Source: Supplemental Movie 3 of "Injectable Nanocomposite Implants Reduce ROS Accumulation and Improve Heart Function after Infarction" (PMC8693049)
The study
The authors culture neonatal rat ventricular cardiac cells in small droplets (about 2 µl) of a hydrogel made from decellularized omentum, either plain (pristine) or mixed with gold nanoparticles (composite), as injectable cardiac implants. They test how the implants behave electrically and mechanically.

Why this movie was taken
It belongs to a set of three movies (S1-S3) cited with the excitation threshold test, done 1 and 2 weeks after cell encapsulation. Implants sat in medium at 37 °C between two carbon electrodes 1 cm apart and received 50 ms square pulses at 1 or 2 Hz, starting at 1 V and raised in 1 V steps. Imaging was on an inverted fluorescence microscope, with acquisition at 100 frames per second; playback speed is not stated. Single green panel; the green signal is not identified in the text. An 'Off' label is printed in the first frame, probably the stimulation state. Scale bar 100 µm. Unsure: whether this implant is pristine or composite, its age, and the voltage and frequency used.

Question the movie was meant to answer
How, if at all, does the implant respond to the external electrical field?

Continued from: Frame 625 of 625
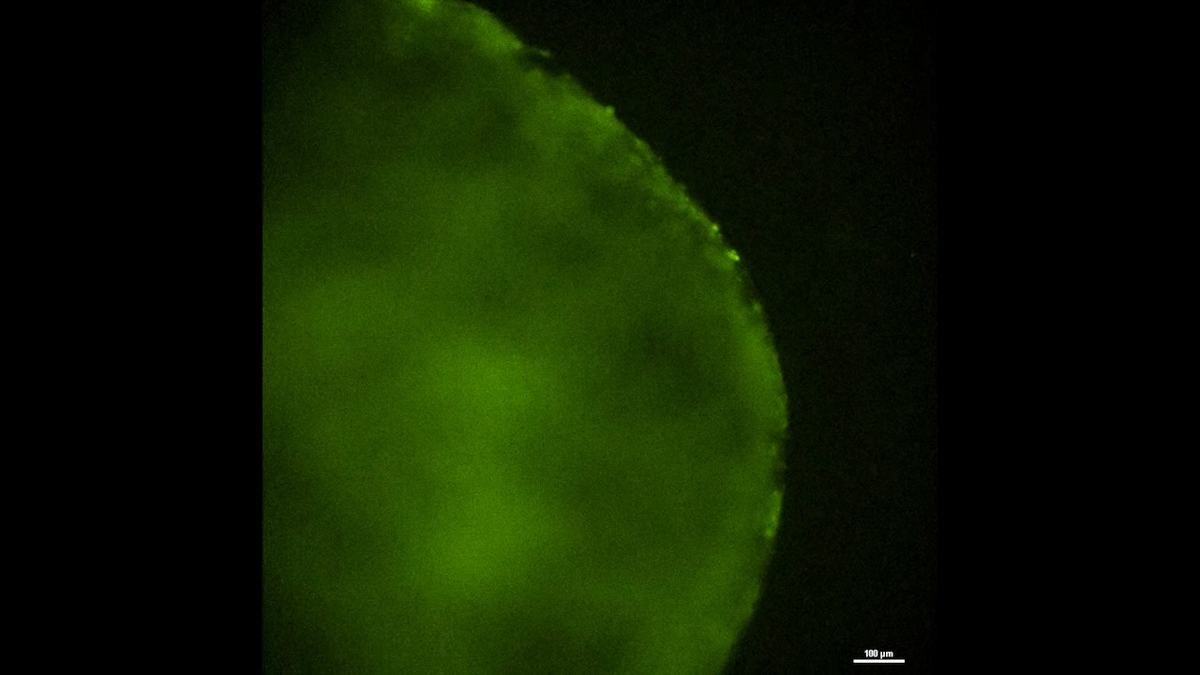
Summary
The implant is a hydrogel droplet whose cardiomyocytes shorten together and draw its margin inward. In cardiac muscle generally, depolarization admits calcium, calcium activates the myofilaments, and gap junctions recruit neighbouring cells. Times assume about 25 frames per second, inferred from one beat per 1 Hz pulse.

The tissue rested for nearly 5 s, then beat five times around the "1 Hz" label, with shortening deepest at frames 129, 153, 179, 203 and 229 (5-9 s), by 12-16 µm, almost relaxing between beats. It went quiet after "Off" appeared at frame 252 (10 s), apart from one beat near 305 (12 s). Around the "2Hz" label it beat ten times, from 373 to 489 (15-20 s), with smaller strokes of mostly 6-8 µm and incomplete relaxation. It relaxed fully after the field stopped, beat once at 564-587 (23 s), and ended at rest. One edge cell brightened by up to about 50% before the margin moved, and the tissue behind the rim by about 6%, in step with the beats, so the unidentified dye probably reports calcium.

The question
The implant follows the field at both rates. Beats came every 25.0 frames under "1 Hz" and every 12.5 under "2Hz", so doubling the pulse rate doubled the beat rate, whatever the playback speed. Each train began about 0.2 s before its label and stopped before the "Off" label, which suggests slightly late captions. Isolated "Off" beats near 305 and 564 show that some contractions need no field; they leave the upper rim almost inactive, whereas paced beats include it. Companion movies of a pristine and a 50 µg/ml implant also show beats at both labelled rates, so following the field does not need gold. Pulse times and voltages are not shown, so neither the excitation threshold nor an effect of gold on it can be judged.

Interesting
1. Both self-generated beats began about 3.1-3.2 s after the last paced beat began, sooner than the almost 5 s of quiet before any pulse, and both seemed to start in the lower rim and hardly recruit the upper tissue. Pacing may load the sarcoplasmic reticulum and favour spontaneous calcium release, or a slow pacemaker site may fire irregularly; poor gap-junction coupling could explain the limited spread. Self-firing is secure, the cause a guess from two events. Long recordings with an HCN channel blocker or ryanodine, and fast calcium mapping of the spread, would test it.

2. Between 2 Hz beats the margin stayed about 6-9 µm short of rest and the edge cell about 35% above its resting brightness, against about 20% at 1 Hz. Faster stimulation raises diastolic calcium in rat ventricular myocytes [PMC5556151], so incomplete clearance probably keeps tension on, with slow hydrogel recoil adding a little. The second 2 Hz beat almost failed in the upper tissue, a possible limit on recovery. Confidence is moderate. Ratiometric calcium imaging with force measurement across frequencies, plus blebbistatin, would separate these.

3. The calcium-like flashes are strong at the rim but about 1% or less in the deep tissue. Active cells may be concentrated near the surface, where oxygen is better, or blur may hide deep transients. Confidence is low. Light-sheet calcium imaging and sections stained for troponin and connexin 43 would tell.

